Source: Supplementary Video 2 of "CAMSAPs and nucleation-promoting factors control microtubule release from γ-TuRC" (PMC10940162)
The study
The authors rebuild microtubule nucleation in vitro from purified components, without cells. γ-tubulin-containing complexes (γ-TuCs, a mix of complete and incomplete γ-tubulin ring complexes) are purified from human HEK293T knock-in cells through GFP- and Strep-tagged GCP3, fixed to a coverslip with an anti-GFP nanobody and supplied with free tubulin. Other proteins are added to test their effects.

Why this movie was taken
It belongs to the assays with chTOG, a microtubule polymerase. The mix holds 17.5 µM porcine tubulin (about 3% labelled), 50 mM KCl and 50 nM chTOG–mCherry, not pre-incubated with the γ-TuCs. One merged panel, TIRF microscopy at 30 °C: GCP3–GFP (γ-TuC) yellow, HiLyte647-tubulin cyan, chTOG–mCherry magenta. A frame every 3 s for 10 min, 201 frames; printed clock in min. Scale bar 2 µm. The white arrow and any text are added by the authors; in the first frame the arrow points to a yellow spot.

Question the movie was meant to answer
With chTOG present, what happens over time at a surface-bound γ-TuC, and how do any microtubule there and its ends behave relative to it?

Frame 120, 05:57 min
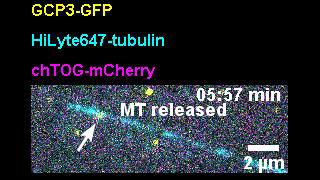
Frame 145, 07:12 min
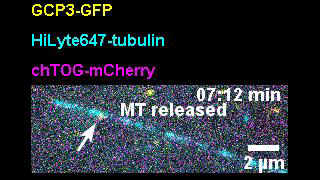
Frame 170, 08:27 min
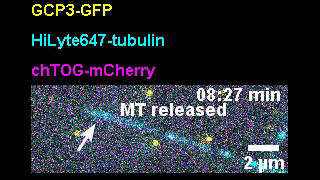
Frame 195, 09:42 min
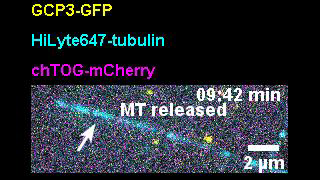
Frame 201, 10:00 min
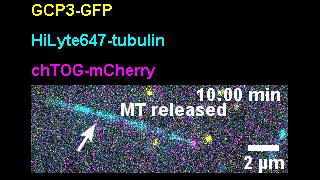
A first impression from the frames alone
Sudden minus-end loss stops close to the junction between post-release lattice and the original γ-TuC-templated lattice. Seen: about 3 µm is lost between 08:15 and 08:18, leaving about 0.5 µm beyond the nucleation site, and regrowth follows within seconds. The notes give a backward slide of about 0.35 µm, then about 0.2 µm back. The original minus end should therefore lie about 0.15 µm beyond the site, which is within roughly a diffraction limit of where loss stopped. Inference: nearly all lattice added after release was removed, and the lattice built from the γ-TuC resisted. Possible reasons are a different lattice structure, a defect or weak joint at the old end, or a rescue site. A break at this joint would give the same endpoint. One event could be coincidence.

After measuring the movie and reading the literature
Freed microtubule end shrinks suddenly, then regrows
In the one released microtubule filmed, the newly grown minus end lost about 3.2 µm within a single 3-second frame and then regrew, probably stopping 0.3-0.6 µm short of the older, complex-templated lattice, so nothing shows that the junction stopped it.

The test this idea needs, stopping points of many released minus ends, cannot be run: there is one event in one microtubule. One measurement also went partly against my reading, and it is given below.

After release at about frame 105 the minus end grows to 3.8 µm beyond its nucleation site. Between frames 166 and 167 it loses 3.2 µm, then regrows. The loss is real. Frames are not repeated and fixed spots move by no more than about a pixel. The rebuilt stretch has an unrelated speckle pattern while old lattice keeps its own, so tubulin was lost and replaced.

Did it stop at the joint between post-release and γ-TuC-built lattice? Labelled-tubulin speckles serve as fixed marks. Lattice 3.6-8.2 µm away slid back by 0.30 µm and had nearly recovered, to 0.07-0.09 µm, at the loss. Moving the original end by that amount leaves the stop 0.5-0.57 µm outside it, bootstrap limits 0.41-0.70. The contrary evidence is lattice nearest the joint: a text-free strip gives a slide of 0.23 µm at the loss, and up to 0.45 µm, at the search limit, in earlier frames. The first value leaves a gap of 0.3-0.4 µm; the second would almost close it. Contour length is unchanged and two far segments agree on 0.13 µm, so I favour the far value. My working range is 0.3-0.6 µm. A stop that near would occur by chance in roughly one case in six to twelve (inference). The γ-TuC's GFP had gone 8-9 frames earlier.

The abruptness is unremarkable here. Two of two neighbours examined retract at least 3.35 and 1.7 µm in single frames and vanish, and the paper reports that chTOG raises catastrophe frequency. The simplest account is minus-end catastrophe with rescue at an arbitrary place. That mechanism is inferred; a break near the same place is not excluded at 3 s sampling.

Five other movies gave no comparable uncapped shrinkage; the released ends followed by kymograph carry CAMSAPs.

Extended Data Fig. 3a,b plots this event, including the remaining stub and regrowth; the passages I read do not comment on the loss. Free minus-end dynamics are described in PMC10450741, and rescue at drug-induced lattice defects in PMC8713758.

Verdict: sudden loss confirmed in 1 of 1; the link to the junction is not supported, and not strictly excluded.

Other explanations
1. Break in post-release lattice (photodamage or weak point), fragment lost: about 18%. For: complete within a frame. Against: not needed, as 2 of 2 neighbours retract as fast; no fragment seen in the cropped panel in 167-170, only an isolated cyan dot in 171-172. Cannot be excluded at 3 s.
2. Junction or templated lattice stopped the loss (first reader): about 8%. For: stop lies in the inner 8-16% of added lattice; the near-segment fit at 119-166 would bring the old end within 0.1-0.2 µm. Against: that fit sits at its search limit, drops to -0.23 at the loss itself, and conflicts with far segments and constant contour length; central estimate leaves about 0.5 µm of post-release lattice.
3. Bound γ-TuC or surface tether: about 3%. Against: GFP gone at 158, stop 0.6 µm from its site. Bleached GFP or an unlabelled tether is not excluded.
4. End swung out of TIRF: about 1%. Against: unrelated speckles after regrowth.

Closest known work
PMC10940162 (source, opened): plots this same event without comment.
PMC10450741 (Henkin 2023, opened, passages): nearest other paper. Dynamic minus ends scored for growth and catastrophe in vitro; γ-TuRC-uncapped microtubules. Differs: KIF2A and spastin; no junction analysis in the passages read.
PMC8713758 (Rai 2021, opened, passages): protofilament-number mismatch gives lasting defects that can act as repeated rescue sites; precedent for the first reader's idea. Differs: drugs, mainly plus ends. Says severed minus ends behave heterogeneously without drugs.
PMC9930161 (opened): my searched words returned only methods text, nothing on uncapped minus-end shrinkage.
PMC3260198, PMC11099078 (abstracts only): GTP-like islands cause rescues; γ-TuRC and minus end locally mismatched.
Left as new: only the measured position of one stop relative to the old end, which shows no effect.

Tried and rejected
Swing out of TIRF. Splice, repeats, drift. Retained γ-TuC as the stop. Near-segment slide: in the first version 0.4-3.6 µm gave -0.60 to -0.77 at 119-162 and -0.65 at 167-169 (r 0.43-0.80) but -0.17 at 163-166 and -0.07 at 170-173; this would put the old end at the stop, but the jumps are inconsistent and text overlaps the strip. The text-free rerun gave -0.23 at 167-169, with the disagreement reduced but not removed. Speckles at -0.5 to +0.9 µm before/after: r 0.54, inconclusive. Frame 170 fit failed (error 0.31 µm). CAMSAP movies as a test set: ends decorated, so not comparable.

